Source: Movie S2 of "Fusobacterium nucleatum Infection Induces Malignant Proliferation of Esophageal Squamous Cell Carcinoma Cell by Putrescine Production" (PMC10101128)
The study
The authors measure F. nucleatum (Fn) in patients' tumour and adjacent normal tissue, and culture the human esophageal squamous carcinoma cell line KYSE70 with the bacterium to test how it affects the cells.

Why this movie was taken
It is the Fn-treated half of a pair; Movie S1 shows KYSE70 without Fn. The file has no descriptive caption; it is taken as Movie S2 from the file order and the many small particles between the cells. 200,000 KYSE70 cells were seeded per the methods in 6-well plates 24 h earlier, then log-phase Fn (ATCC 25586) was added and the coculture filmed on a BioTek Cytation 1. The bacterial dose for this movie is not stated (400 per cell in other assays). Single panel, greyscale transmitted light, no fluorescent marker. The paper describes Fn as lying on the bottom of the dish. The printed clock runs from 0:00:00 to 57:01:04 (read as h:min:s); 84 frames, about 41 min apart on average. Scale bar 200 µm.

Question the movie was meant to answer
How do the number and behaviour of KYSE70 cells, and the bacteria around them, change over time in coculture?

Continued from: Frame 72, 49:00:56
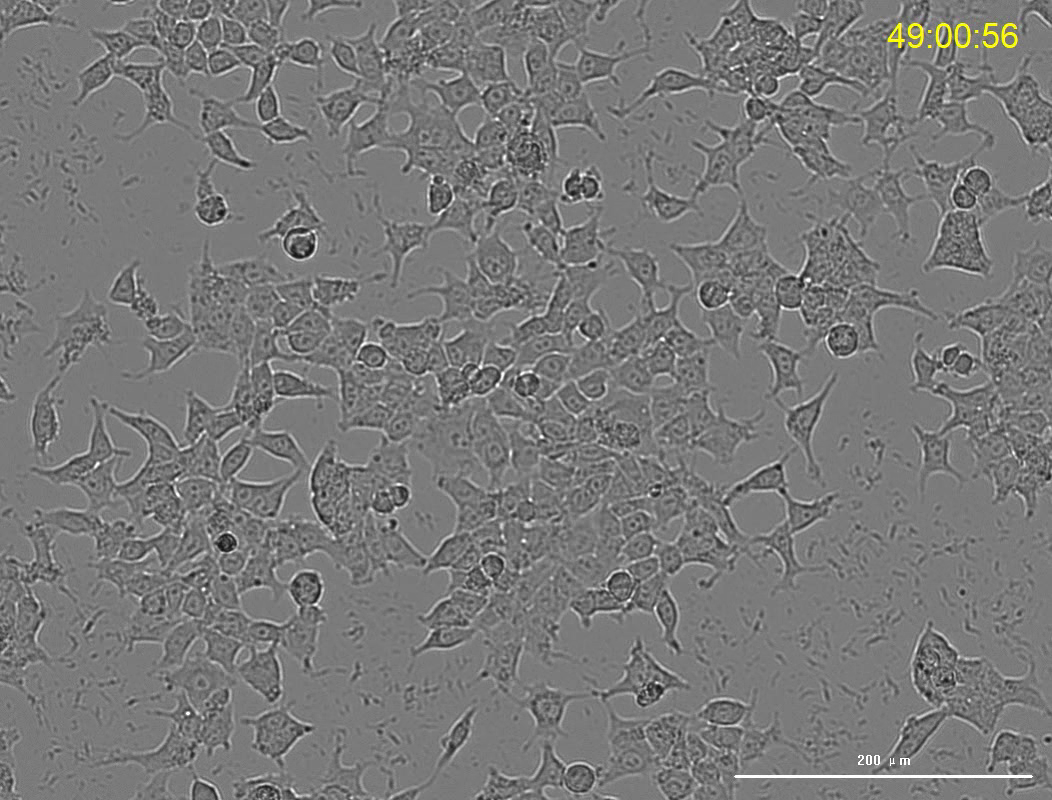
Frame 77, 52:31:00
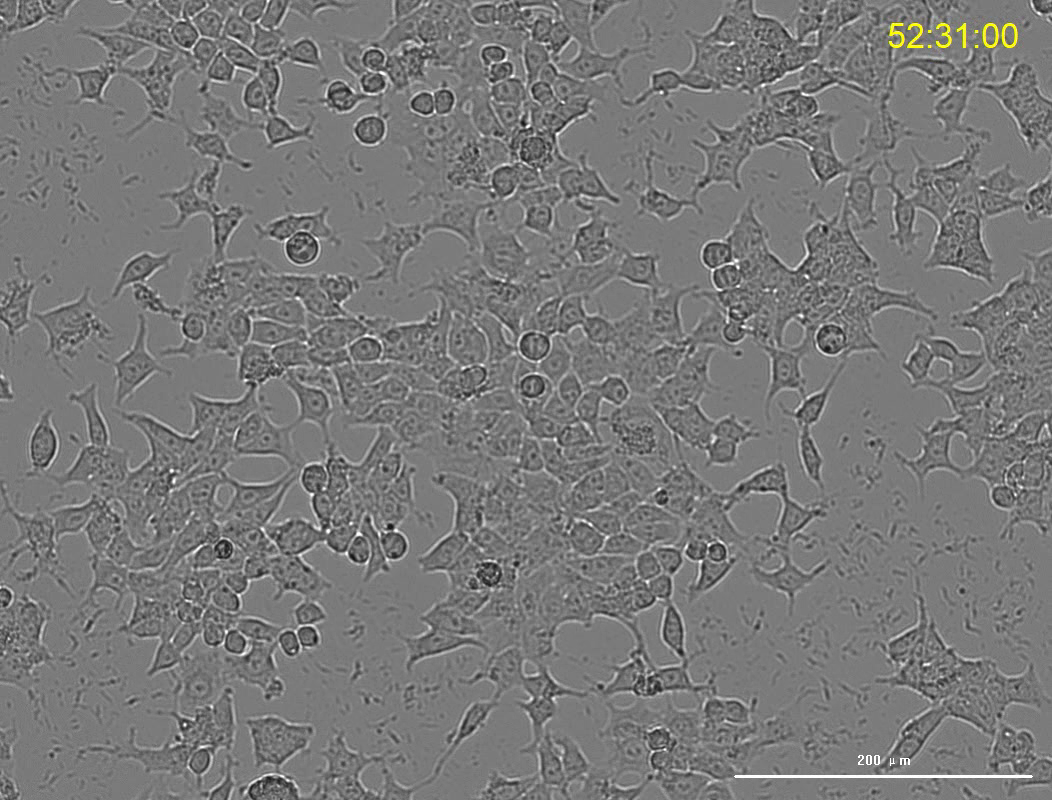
KYSE70 cells remain strongly proliferative at 52.5 h, with at least ten divisions finished or apparent in 3.5 h. A spindle cell right of the central island rounds by 50 h and is two stretched daughters by 51 h. A flat cell low in the centre does the same, and a large round upper-central cell splits after 51.5 h. Below the left island, small round cells accumulate, probably from several near-simultaneous divisions.

Compact grouping proves reversible. The curved granular group loses its smooth outline, with several cells rounding along it by 52.5 h, while the smooth-edged bottom-right cluster spreads into angular cells. Changing junctional tension and renewed adhesion could explain this.

One right-central cell I expected to be entering mitosis stays round and undivided for 3.5 h, so delayed mitosis, arrest or poor adhesion is possible. A rounded cell low in the central island becomes dark and coarse, perhaps early death. The dark-cored cell and dark remnant persist.

The beaded Fn clump at the far left is drawn out beside its smooth former sister and a neighbouring cell by 51.5 h, so such clumps hold together as cells pull on them. Loose rods remain only on uncrossed dish.

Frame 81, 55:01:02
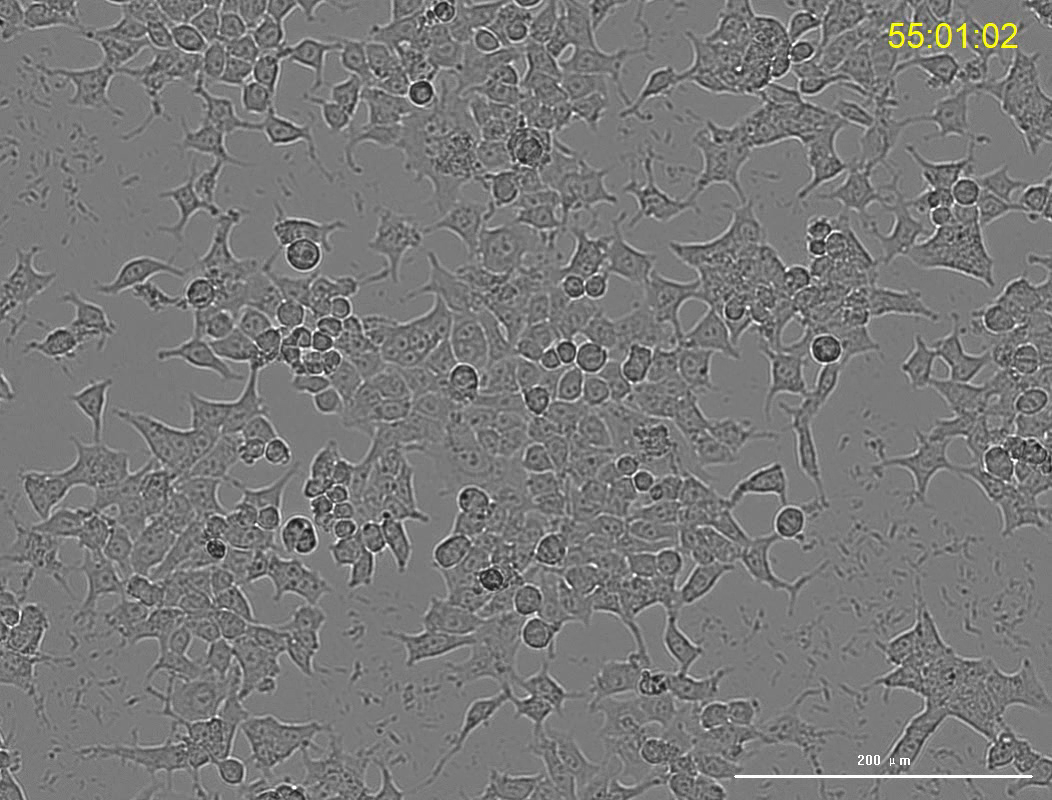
KYSE70 cells go through one of their densest division bursts, with roughly ten or more splits finished or apparent in 2.5 h. At the central island's left end, several flat neighbours round by 53.5–54.5 h and become a tight cluster of small round cells by 55 h, probably several near-synchronous mitoses. Just below, an angular cell is round at 54.5 h and two blebbing daughters at 55 h. At the far left, a broad cell also rounds and leaves two spread cells. Adhesion returns in the upper-centre and lower-left round groups, which flatten into angular cells.

One large cell below the island is round at 53–53.5 h, appears lobed at 54.5 h, then is a round body with dark contents; overlap, regressed cytokinesis or early death could explain it. A round central cell shrinks and becomes angular without visibly dividing.

The coarse dark cell, dark remnant and dark-cored cell persist without visible lysis. A beaded clump of probable Fn rods still lies over a flat cell in the central island; on uncrossed dish, rods remain scattered.

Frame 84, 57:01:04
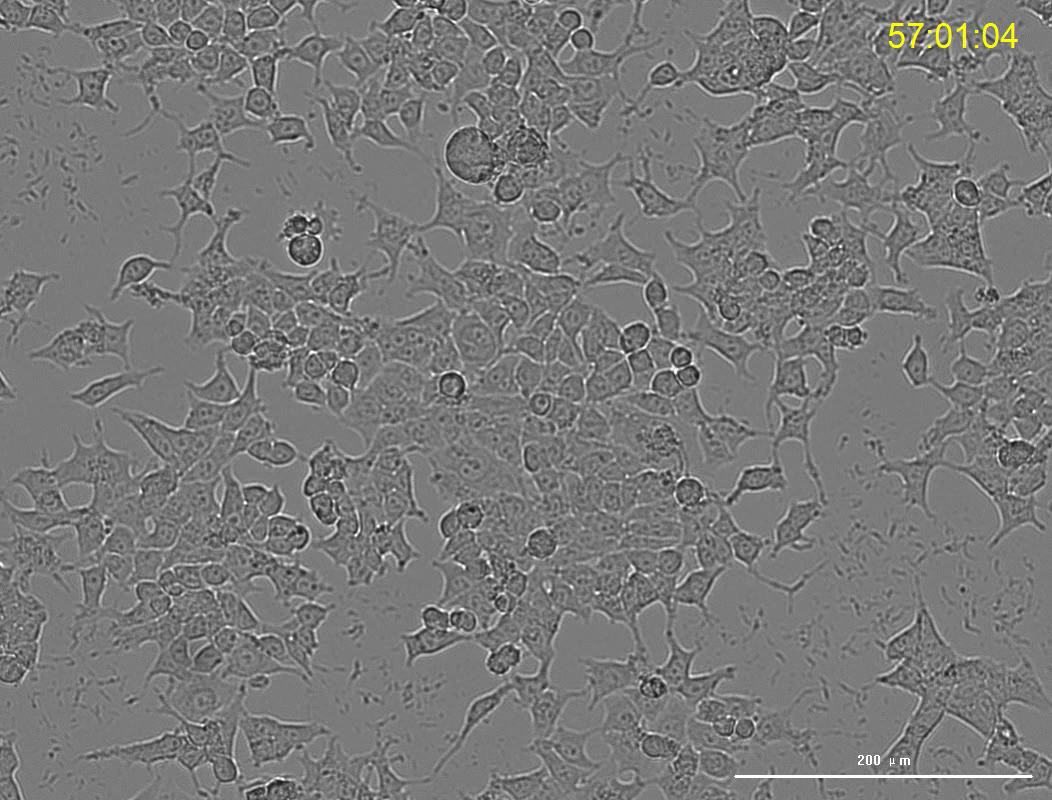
KYSE70 cells are still dividing quickly at 57 h, with about six or seven splits finished or apparent in 2 h. A cell beside the central island is round at 56 h and two at 56.5 h; its neighbour splits in the next half hour, as does a large round cell below the island. Daughters beneath the left island flatten equally fast, and the large cell with dark contents spreads there, which weakens my early-death reading.

In the upper centre, one very broad, granular cell retracts within an hour into a sphere about 30–35 µm across, against 18–20 µm for ordinary round cells. It lies near where a star-shaped giant rounded at 17 h and may be that cell. A polyploid or multinucleate cell entering mitosis or losing adhesion could do this; it has not divided. The spread neighbour of the dark-cored cell rounds by 56.5 h and breaks into beads by 57 h, consistent with apoptosis.

Over the movie, division far outpaces visible death. Cell-covered area rises from about 12% to 60% of the field, against 12% to 44% in the one untreated field. Moving cells have cleared much of the dish of Fn rods, some still carried in beaded clumps; uncrossed dish keeps nearly its full density.

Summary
KYSE70 cells multiply by repeating one cycle: a spread cell withdraws its adhesions, rounds for mitosis, splits, and its daughters often bleb before flattening within about 0.5–3 h, probably by rebuilding integrin adhesions and actin protrusions. At 0 h the cells are sparse, in singles and small groups. Divisions are visible from about 1 h. By 21.5 h spindle-shaped daughters are crawling and forming chains, by 32.5 h these have joined into a central island, and by 57 h cells cover about 60% of the field, up from 12%. Visible death or loss is rare: two cells in the first 6.5 h, the vacuolated cell after 18 h, a drifting cell that fragments near 23 h, a dark body that shrinks by 34.5 h and a cell that breaks into beads at 57 h. Fn rods on the dish triple by about 9.5 h, probably by settling, then hold steady where no cell goes. Crawling cells clear them from their paths, and some carry beaded clumps.

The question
The movie answers partly. KYSE70 keep dividing, spreading and joining islands throughout, so Fn does not stop proliferation here. Against Movie S1, filmed on the same clock and starting at the same coverage, area grows about fivefold with Fn and 3.6-fold without (12% to 60% against 12% to 44%). That fits faster growth with Fn, but area also reflects spreading and motility, and one field per condition is not a cell count. Stretched cells, chains and compact groups also form without Fn. Rod density on uncrossed dish is flat after about 10 h, which argues against sustained bacterial growth there. Unlabelled transmitted light cannot show whether rods are alive, or whether those on cells are attached or inside.

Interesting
1. Tumour cells sweep Fn off the dish. Where one left-hand cell crawled, exposed dish fell from about 100 rods per 10,000 µm² at 18.5 h to 12 at 35.5 h, while an uncrossed patch nearby stayed near 80–90. The cell carried a beaded clump from 25 h, and at its division by 41 h one daughter kept it. Migrating cells clear beads in a similar way (PMC2195451). Clearance is measured; that the beads are rods is likely, their position unknown. Labelled Fn, confocal imaging and an antibiotic-protection assay, with cytochalasin D to block actin-driven uptake, would separate surface transport from uptake.

2. Some cells appear to fail cytokinesis and grow. The lone bottom-left round cell is two-lobed at 17 and 43 h, single again within about an hour each time, and widens from 19 to 29 µm. A giant upper-centre cell rounds at 17 h, regains one broad outline by 20 h, and a cell near there is a 30–35 µm sphere at 57 h. Weak adhesion can block abscission in other cells (PMC6702736). Ploidy is a guess. Histone and membrane labels with and without Fn would test it.

3. A lone round cell above the left island stays almost in place and shows a dark, shifting inclusion in a pale rim from about 25 h, without lysing by 57 h. Vacuolation, slow death or one cell inside another (entosis) could explain it. Confidence is low. Two-colour membrane labelling with a death dye, plus ROCK inhibition to block entosis, would test this.

